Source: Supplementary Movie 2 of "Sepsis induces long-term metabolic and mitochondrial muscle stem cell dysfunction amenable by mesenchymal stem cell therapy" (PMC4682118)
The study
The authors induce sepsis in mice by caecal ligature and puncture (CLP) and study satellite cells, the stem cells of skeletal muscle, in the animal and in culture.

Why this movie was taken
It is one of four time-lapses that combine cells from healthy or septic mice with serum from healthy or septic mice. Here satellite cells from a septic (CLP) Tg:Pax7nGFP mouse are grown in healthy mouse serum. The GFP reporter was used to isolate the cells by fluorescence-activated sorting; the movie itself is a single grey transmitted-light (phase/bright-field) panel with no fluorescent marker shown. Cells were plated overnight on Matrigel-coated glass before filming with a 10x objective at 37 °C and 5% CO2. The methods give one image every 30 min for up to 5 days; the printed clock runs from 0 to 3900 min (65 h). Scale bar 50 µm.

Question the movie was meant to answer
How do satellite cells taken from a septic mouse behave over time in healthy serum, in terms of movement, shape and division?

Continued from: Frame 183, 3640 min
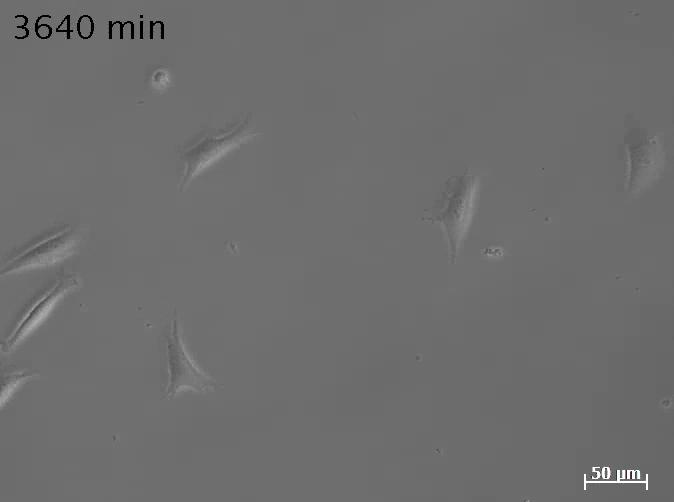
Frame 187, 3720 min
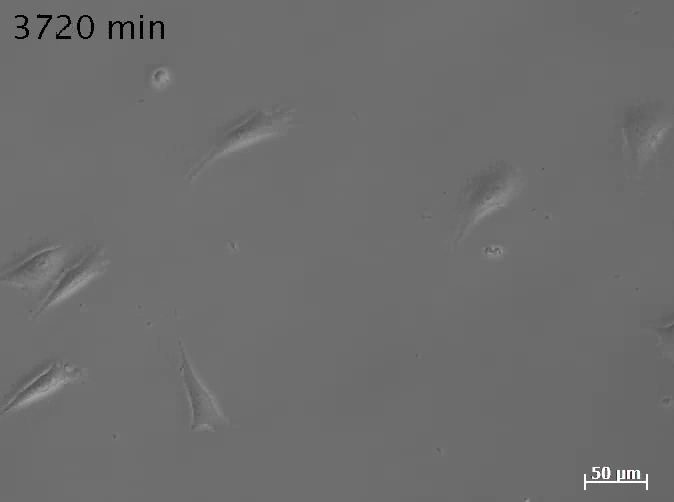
Every clearly visible cell born in the latest divisions now crawls with a front and a tail, so recovery from mitosis has passed from spreading into travel. The upper and lower daughters of the incoming cell move further apart, to about 215 µm. The upper carries its body forward about 30 µm while its tail tip stays nearly fixed, stretching it to about 100 µm; the lower passes through a forked front, then narrows and pulls its tail in about 25 µm, so rear release differs between siblings.

Both daughters of the third division advance in parallel, about 35 µm. As one comes alongside a neighbouring spread cell, that cell pulls its front back about 20 µm between 3700 and 3720 min and broadens. This fits contact inhibition of locomotion, though only one partner retreats.

The undivided sister drops its side corner, leaving a small remnant, and advances about 25 to 30 µm behind its broad end, resolving its stalled polarity. The old round cell is unchanged.

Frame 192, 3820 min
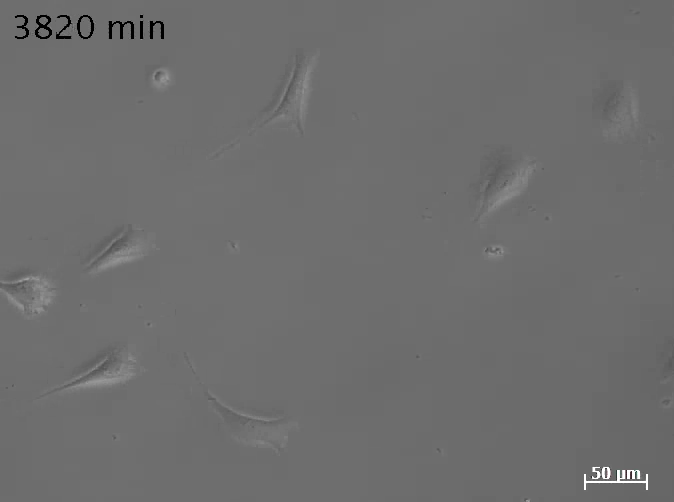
The cells keep travelling, and the upper daughter of the incoming cell and its sibling now also steer. The lower one swings its front through a wide turn from about 3740 min and advances its body roughly 50 µm, while its tail tip stays nearly fixed, leaving a thin tether and a bowed, tensioned edge. The upper one splits its front into two corners by 3760 min, then extends one far more, turning sharply while its tail follows about 25 µm. Probably a lateral lamella captures most actin assembly while the old rear adhesions still hold.

The third division's daughters move on about 45–50 µm. The lower one shortens by 3760 min, then re-lengthens to about 90 µm behind a held tail. The neighbour that withdrew touches the upper one's rear near 3760 min, then fans out without following, which adds to the case for contact inhibition.

The longer daughter's visible progeny crawls about 30 µm inward and rounds into an oval. The undivided sister draws in its tail, still without dividing about 32 h after its birth. The old round cell is unchanged.

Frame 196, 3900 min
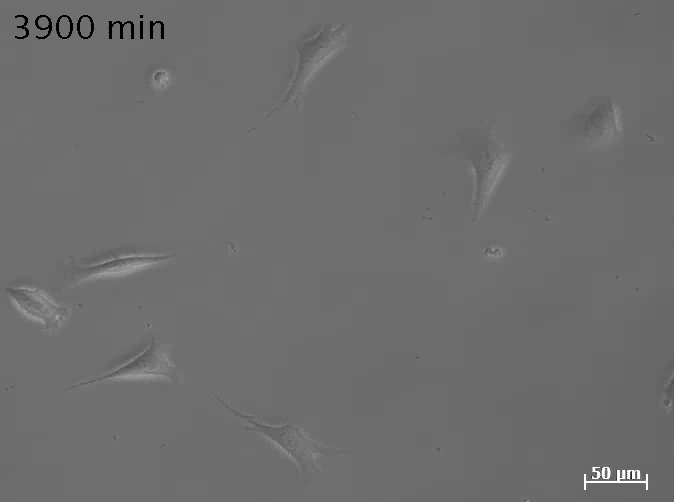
The movie ends with cells still migrating, mainly by stretching and then letting go at the rear. The upper daughter of the incoming cell advances and broadens its front while its tail tip creeps in about 25 µm by 3880 min, then draws in about 30 µm within the last 20 min and leaves a small fragment behind. This speeding up is expected when myosin tension overcomes rear adhesions. Its sibling pulls its tail in more gradually, about 40 µm, and loses its bowed edge as new prongs form.

The third division's lower daughter moves about 28 µm. The upper one folds its front into a point and extends its old rear, possibly reversing toward the neighbour. That neighbour now advances into view beneath it, weakening my case for contact inhibition.

The undivided sister pivots around a fixed tail tip, still undivided nearly 34 h after birth, and the round cell is unchanged. Another spread cell of unknown parentage edges along the border beyond the sister.

So these septic-origin cells can spread, migrate and divide in healthy serum, with slow, uneven cycles. Whether healthy serum restored this needs the other three serum combinations.

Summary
Satellite cells leave quiescence when isolated, then crawl and divide as myoblasts. From the start, two septic-origin cells spread and migrate by extending a front and stretching, then releasing, a tail, probably through actin assembly, myosin tension and adhesion turnover. The small cell has almost entirely left the field by about 1300 min. The broad cell releases its tail between 380 and 560 min, then mostly reshapes in place as a spindle. It rounds up between 1800 and 1820 min and forms two bodies by 1880 min; both daughters re-spread by 1920 min and separate by 2400 min. They migrate more persistently from about 2600 to 3100 min, when three other cells enter. The longer daughter and one incoming cell round up at 3440–3460 min and divide by 3480 min. Another incoming cell divides around 3540–3600 min. The new daughters re-spread within about an hour and crawl until 3900 min. The shorter daughter never divides, and one round cell never spreads.

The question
In healthy serum these septic-origin cells move, change shape and divide, so the movie answers the descriptive question clearly, though for few cells. Movement is bursty, with fronts, tails and turns (280, 3100, 3900 min). Shapes shift between fans, spindles and mitotic spheres (1400, 1820, 3460 min). Divisions appear at 1880, 3480 and 3600 min, with daughters recovering at 1920 and 3520 min. The first comes after about 31 h of filming; one daughter then takes 26–27 h, against an average of 10 h between first and second divisions of satellite cells on cultured healthy fibres (PMC3157006). The movie only partly addresses recovery, which needs the other serum combinations. In the companion movies, healthy cells in healthy serum divide by about 1380 min and fill the field, while the two septic cells seen in septic serum are both round by 460 min and never divide. This fits a lasting delay plus partial relief by healthy serum, but one field each, at unequal density, cannot establish either.

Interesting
First, the two sisters differ: one divides after 26–27 h, while the other remains undivided nearly 34 h after birth, yet still crawls. It could have a longer cycle, or be returning to quiescence or differentiating. The timing is clear, the cause unknown. Many sister pairs could be tracked with a FUCCI cell-cycle reporter, then stained for Pax7, MyoD and myogenin.

Second, the broad cell hardly travels for hours before its first division, while its daughters later cover 70–120 µm in 500 min. Motility may recover as metabolism does, or serum and matrix may change. I am confident of the contrast in this lineage only. Tracking many cells with a mitochondrial dye, alongside healthy cells, would test this.

Third, two distant cells divide within the same 20 min, and a third within about two hours. Shared timing since activation could explain this, but chance is likely with so few events. Larger fields with complete lineages, compared with randomised division times, would decide.

